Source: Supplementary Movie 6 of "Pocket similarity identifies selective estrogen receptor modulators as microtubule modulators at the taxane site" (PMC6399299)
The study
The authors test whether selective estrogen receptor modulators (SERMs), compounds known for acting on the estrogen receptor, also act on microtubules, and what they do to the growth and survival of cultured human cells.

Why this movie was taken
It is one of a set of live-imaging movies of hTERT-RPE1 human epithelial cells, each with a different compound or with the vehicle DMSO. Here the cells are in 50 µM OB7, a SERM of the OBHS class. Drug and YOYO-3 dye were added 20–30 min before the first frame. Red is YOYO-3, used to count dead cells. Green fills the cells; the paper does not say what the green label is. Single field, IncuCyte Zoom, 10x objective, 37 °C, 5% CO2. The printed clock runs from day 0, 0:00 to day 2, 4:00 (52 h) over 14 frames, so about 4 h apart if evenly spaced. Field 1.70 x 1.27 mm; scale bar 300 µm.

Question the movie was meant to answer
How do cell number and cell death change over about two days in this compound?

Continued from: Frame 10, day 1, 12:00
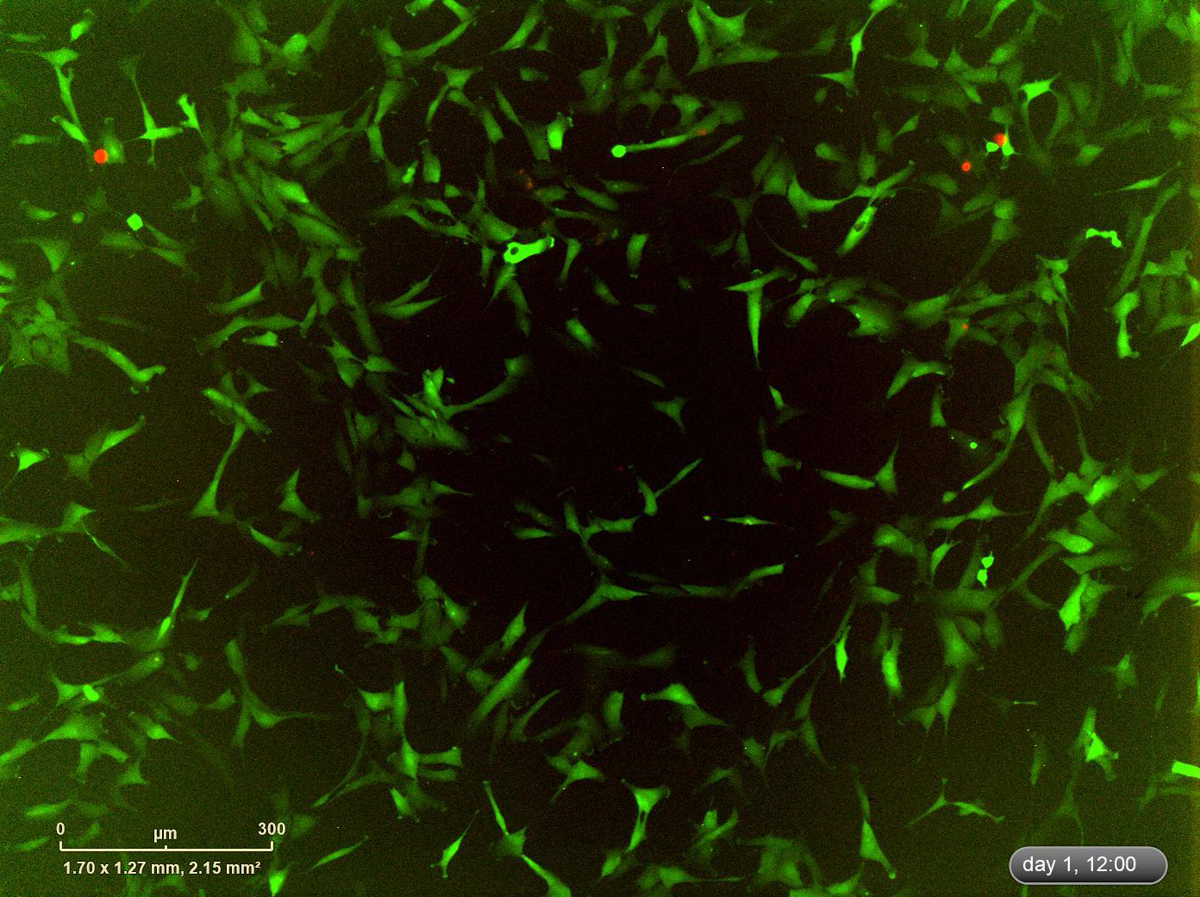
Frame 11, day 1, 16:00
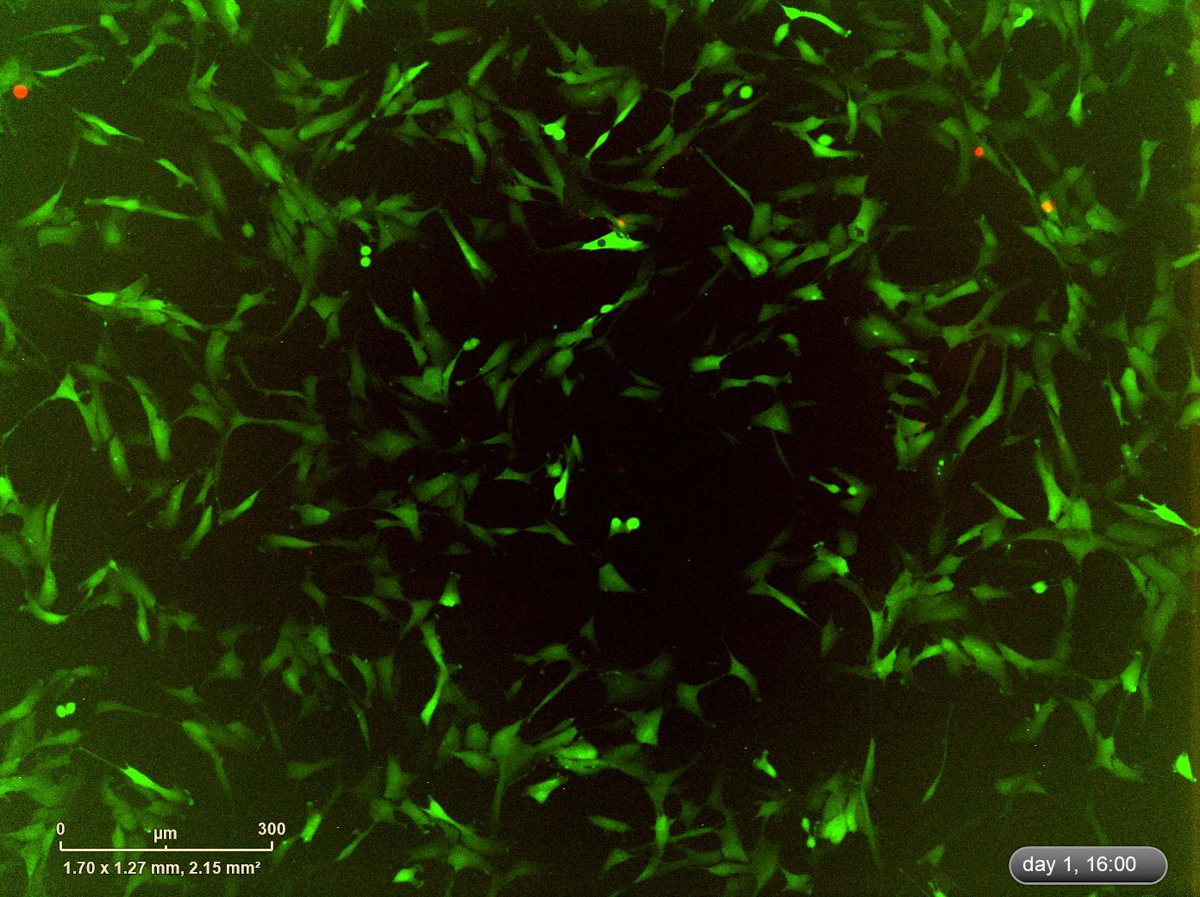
The RPE1 population is still dividing after 40 h in OB7, and this frame again catches several divisions at once. At least three separate pairs of smooth, equal lobes, each about 14–16 µm across, sit in the upper left, near the centre and at the lower left. They are probably daughters in or just after cytokinesis, so these cells likely built working bipolar spindles late in exposure. A few single round cells are probably mitotic, but they remain a small fraction. The number of attached cells has changed little since 36 h, with the small gain in the lower field.

YOYO-3 again shows no clear new death. The two paired corpses are now about 120 µm apart, and the upper-left corpse has moved about 145 µm toward the edge, probably carried by motile cells. The corpse from 16 h on the right is down to a faint point, if it can still be recognised at all. A small signal now borders the probable vacuolated cell, which remains spread with its dye-negative holes. It may be debris from the corpse that faded at 36 h, so that remnant may not have detached.

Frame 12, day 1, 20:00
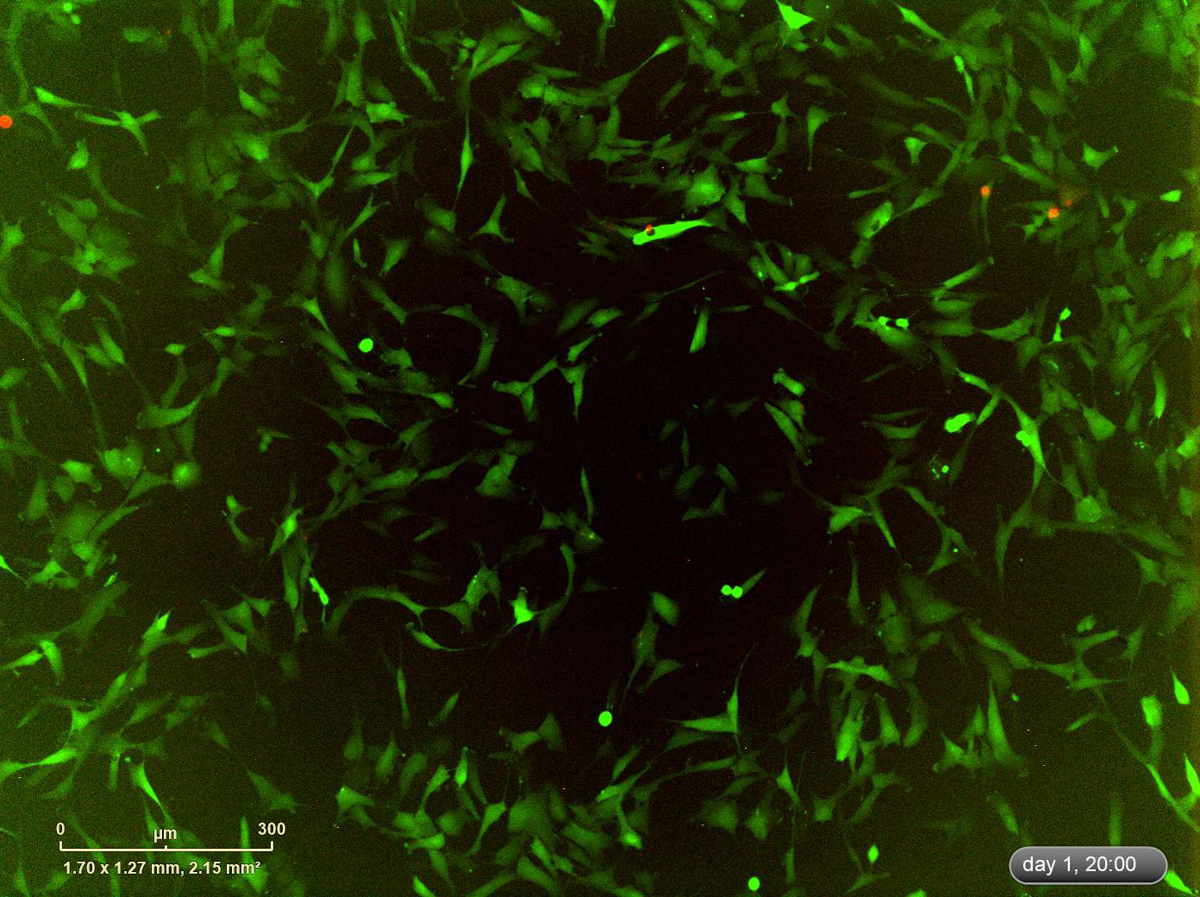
The RPE1 cells are still dividing and rearranging after 44 h in OB7. The three pairs of equal lobes seen at 40 h are gone with no YOYO-3 signal in their place, as expected if daughters re-spread, while a new doublet near the centre is probably another division. Only about three isolated smooth round cells, probably mitotic, are present, so mitotic cells still do not accumulate. Attached cells look slightly more numerous at most, and the chains at lower right have regrouped into new networks.

The larger right-hand corpse now has a small, weak YOYO-3 spot and a diffuse haze beside it. It has been shrinking, so this is more likely a shed piece than a new death, but a separate failing cell is possible. The corpse from 16 h is no longer visible. The small signal beside the probable vacuolated cell now sits at a dark hole within its outline. The cell moved about 70 µm but the signal only about 40 µm, and they were apart at 40 h, so this looks more like a cell crawling over debris, or just reaching it, than cargo carried in that hole. A persistent cluster of small dye-negative bodies among the right-hand cells may be apoptotic fragments, which YOYO-3 would miss.

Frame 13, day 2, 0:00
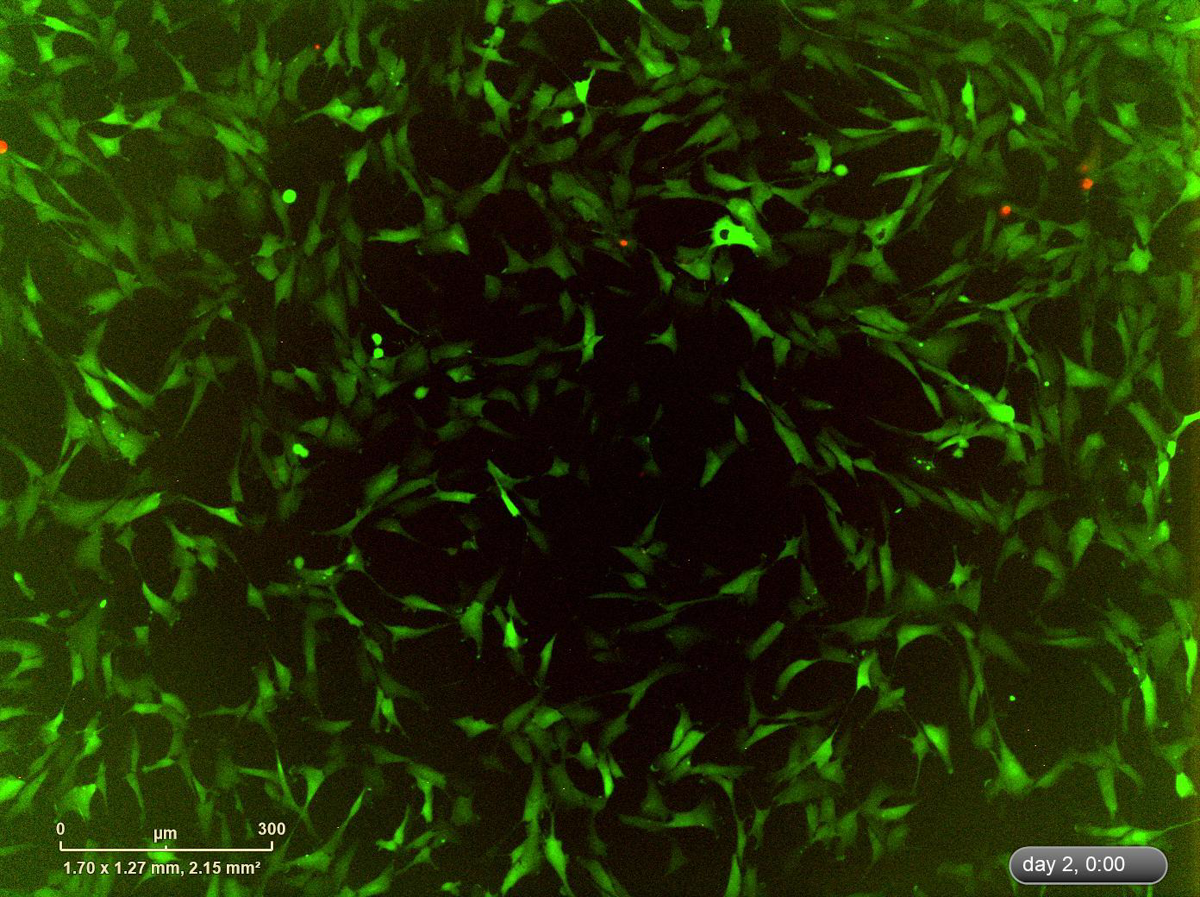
The RPE1 population is still expanding after 48 h in OB7. Attached cells now look more numerous and form more continuous, aligned networks across the upper and right-hand areas. Two compact doublets in the left half of the field are probably new daughters, and few single round cells remain, so mitotic cells still do not accumulate. One doublet, with lobes about 15 µm across, sits within roughly 15 µm of where a round cell lay at 44 h. If this is the same cell, its mitosis or its daughters' re-spreading was slow, but a different cell could have divided there.

YOYO-3 still marks the main corpses and the weak spot with its haze beside the larger right-hand one, plus a small new spot near the top edge that could be a fragment or an isolated death. The probable vacuolated cell keeps a dark, dye-negative hole and has crawled about 100 µm on, leaving the small signal behind about 145 µm away. The signal itself shifted only about 40 µm. The material therefore probably lay against or beneath the cell rather than inside it, though release is possible.

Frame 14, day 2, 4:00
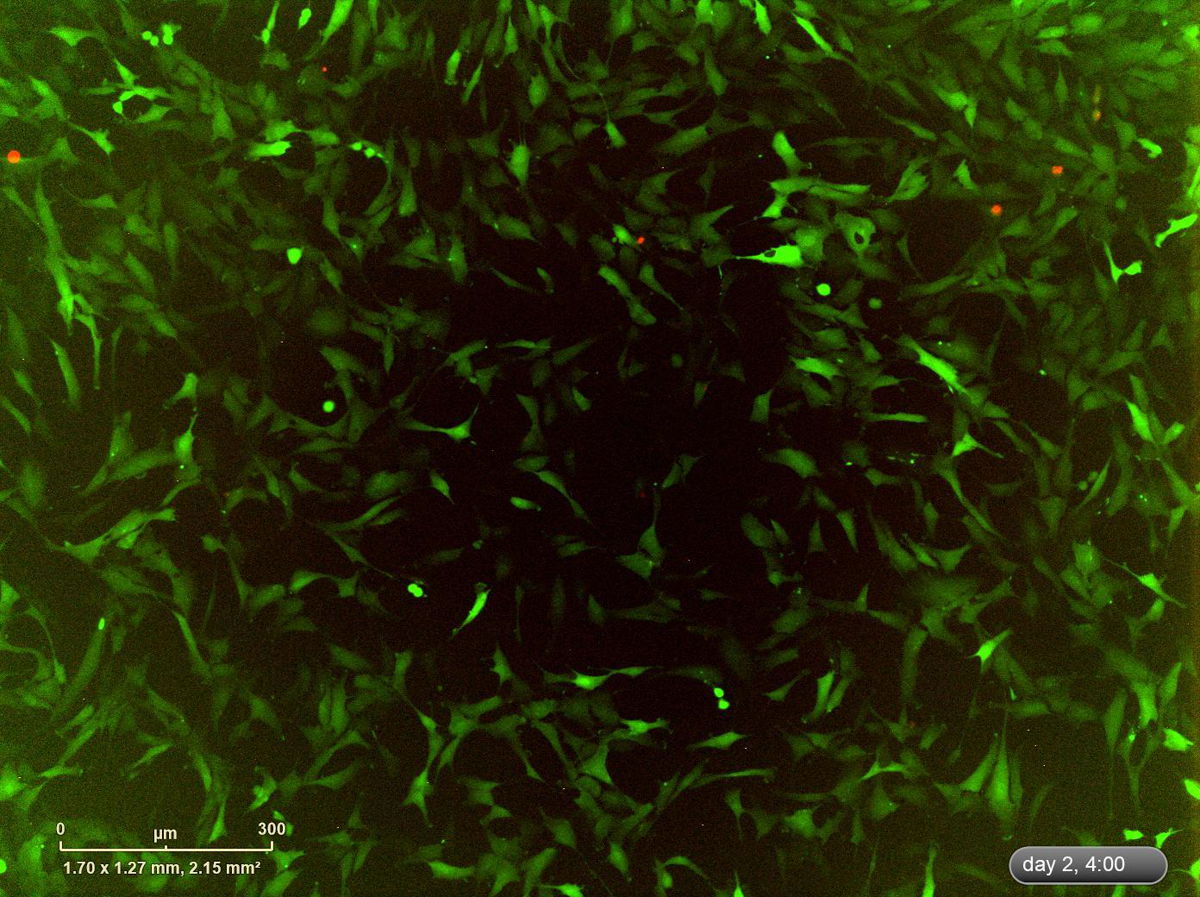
The RPE1 cells are still dividing and surviving after 52 h in OB7. Both doublets seen at 48 h are gone with no YOYO-3 signal in their place, so even the possibly slow one probably re-spread. Two new pairs of roughly equal lobes, left of centre and below centre, are probably fresh daughters. A clump at upper left consists of four bodies in two matched pairs, about 12 and 14 µm across, so two adjacent divisions fit best; an abnormal multipolar division or apoptotic fragments are less likely but possible. Other round cells remain few. Attached cells look slightly more numerous at most over this interval, but far more numerous than at the start.

YOYO-3 shows no clear new death: the main corpses persist, though the larger right-hand one is down to about 15 µm across. The weak piece beside it has moved well away toward the top edge. The other small spot near the top edge has moved only about 30 µm. The probable vacuolated cell has become tapered, still with its hole.

At this dose, OB7 therefore caused neither lasting mitotic arrest nor widespread death. The cells in the companion vehicle movie multiply by much the same factor, so any slowing is too small to resolve from one field each, and these frames cannot reveal estrogen-receptor effects.

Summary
RPE1 cells crawl and stay polarised using actin and microtubules, and they round up to divide on a microtubule spindle. In 50 µM OB7 these activities continued for 52 h. At 0 h roughly a hundred cells lay scattered, some compact. By 8 h many were long or forked, so at least some had probably been still spreading. By 20 h they formed chains and arcs, by 32 h denser groups and by 52 h near-continuous networks. An automatic count rose about 3.7-fold and the area covered by cells went from about 8% to 30%. Bright round cells came and went without accumulating. Equal-lobed doublets, probably new daughters, were present from 8 h, some still joined by a thin bridge, with about four at 28 h and at least three at 40 h. Most vanished by the next frame without YOYO-3 signal, as expected if daughters re-spread. YOYO-3 rose from two or three sites to five by 4 h, then stayed at about four to six. These were mostly the same corpses being moved around, several of them shrinking.

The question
Cell number rises severalfold and death stays low. Doublets from 8 h to 52 h argue against lasting mitotic arrest. The companion movies give scale. In vehicle the same count rises about 4.0-fold, with six to nine YOYO-3 spots, so OB7 slows growth little if at all. In raloxifene it rises only about 1.6-fold with little death, so a strong block on growth would have shown. In 5C6 over a hundred YOYO-3 spots appear by 4 h, so mass killing would have shown too. Each condition is one field, the count is approximate in crowded areas and in the dim field centre, and migration adds to division. YOYO-3 misses early apoptosis, detached cells and corpses already cleared. A modest slowing or mitotic delay therefore stays open, and nothing here identifies OB7's target.

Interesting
First, some corpses shrink while others do not. The large right-hand one goes from about 33 to 15 µm across between 8 and 52 h, the upper central one from about 24 to 11 µm, and one that appeared at 16 h is gone by 44 h. The upper-left corpse stays near 23 µm until about 36 h, so dye fading alone is a poor explanation. Corpses also travel, up to about 145 µm in 4 h where tracking is clear, often against living cells. RPE1 cells can engulf dead cells (PMC10356898), so carriage and digestion are probable but not shown. Frames every few minutes with a membrane marker and a pH-sensitive corpse label would test this.

Second, a bright cell with one dark hole, mostly 5–9 µm across, can be followed from 0 h to 52 h, changing shape and excluding YOYO-3. The hole was there within half an hour of treatment, so it may predate the drug. It could be a macropinosome, an engulfment vacuole or an entotic space. A corpse fragment met this cell at 40–44 h, but the cell then crawled away and left it, so that fragment did not explain the hole. I'm fairly sure it is one cell and unsure what the hole is. Dextran uptake, LAMP1 staining and confocal sections would help.

Third, four round bodies clump together at upper left at 52 h. They form two matched pairs, so two neighbouring divisions are likeliest, but a multipolar division or apoptotic fragments cannot be excluded. H2B and tubulin imaging every 5 min, with annexin V, would decide and would measure mitotic duration.

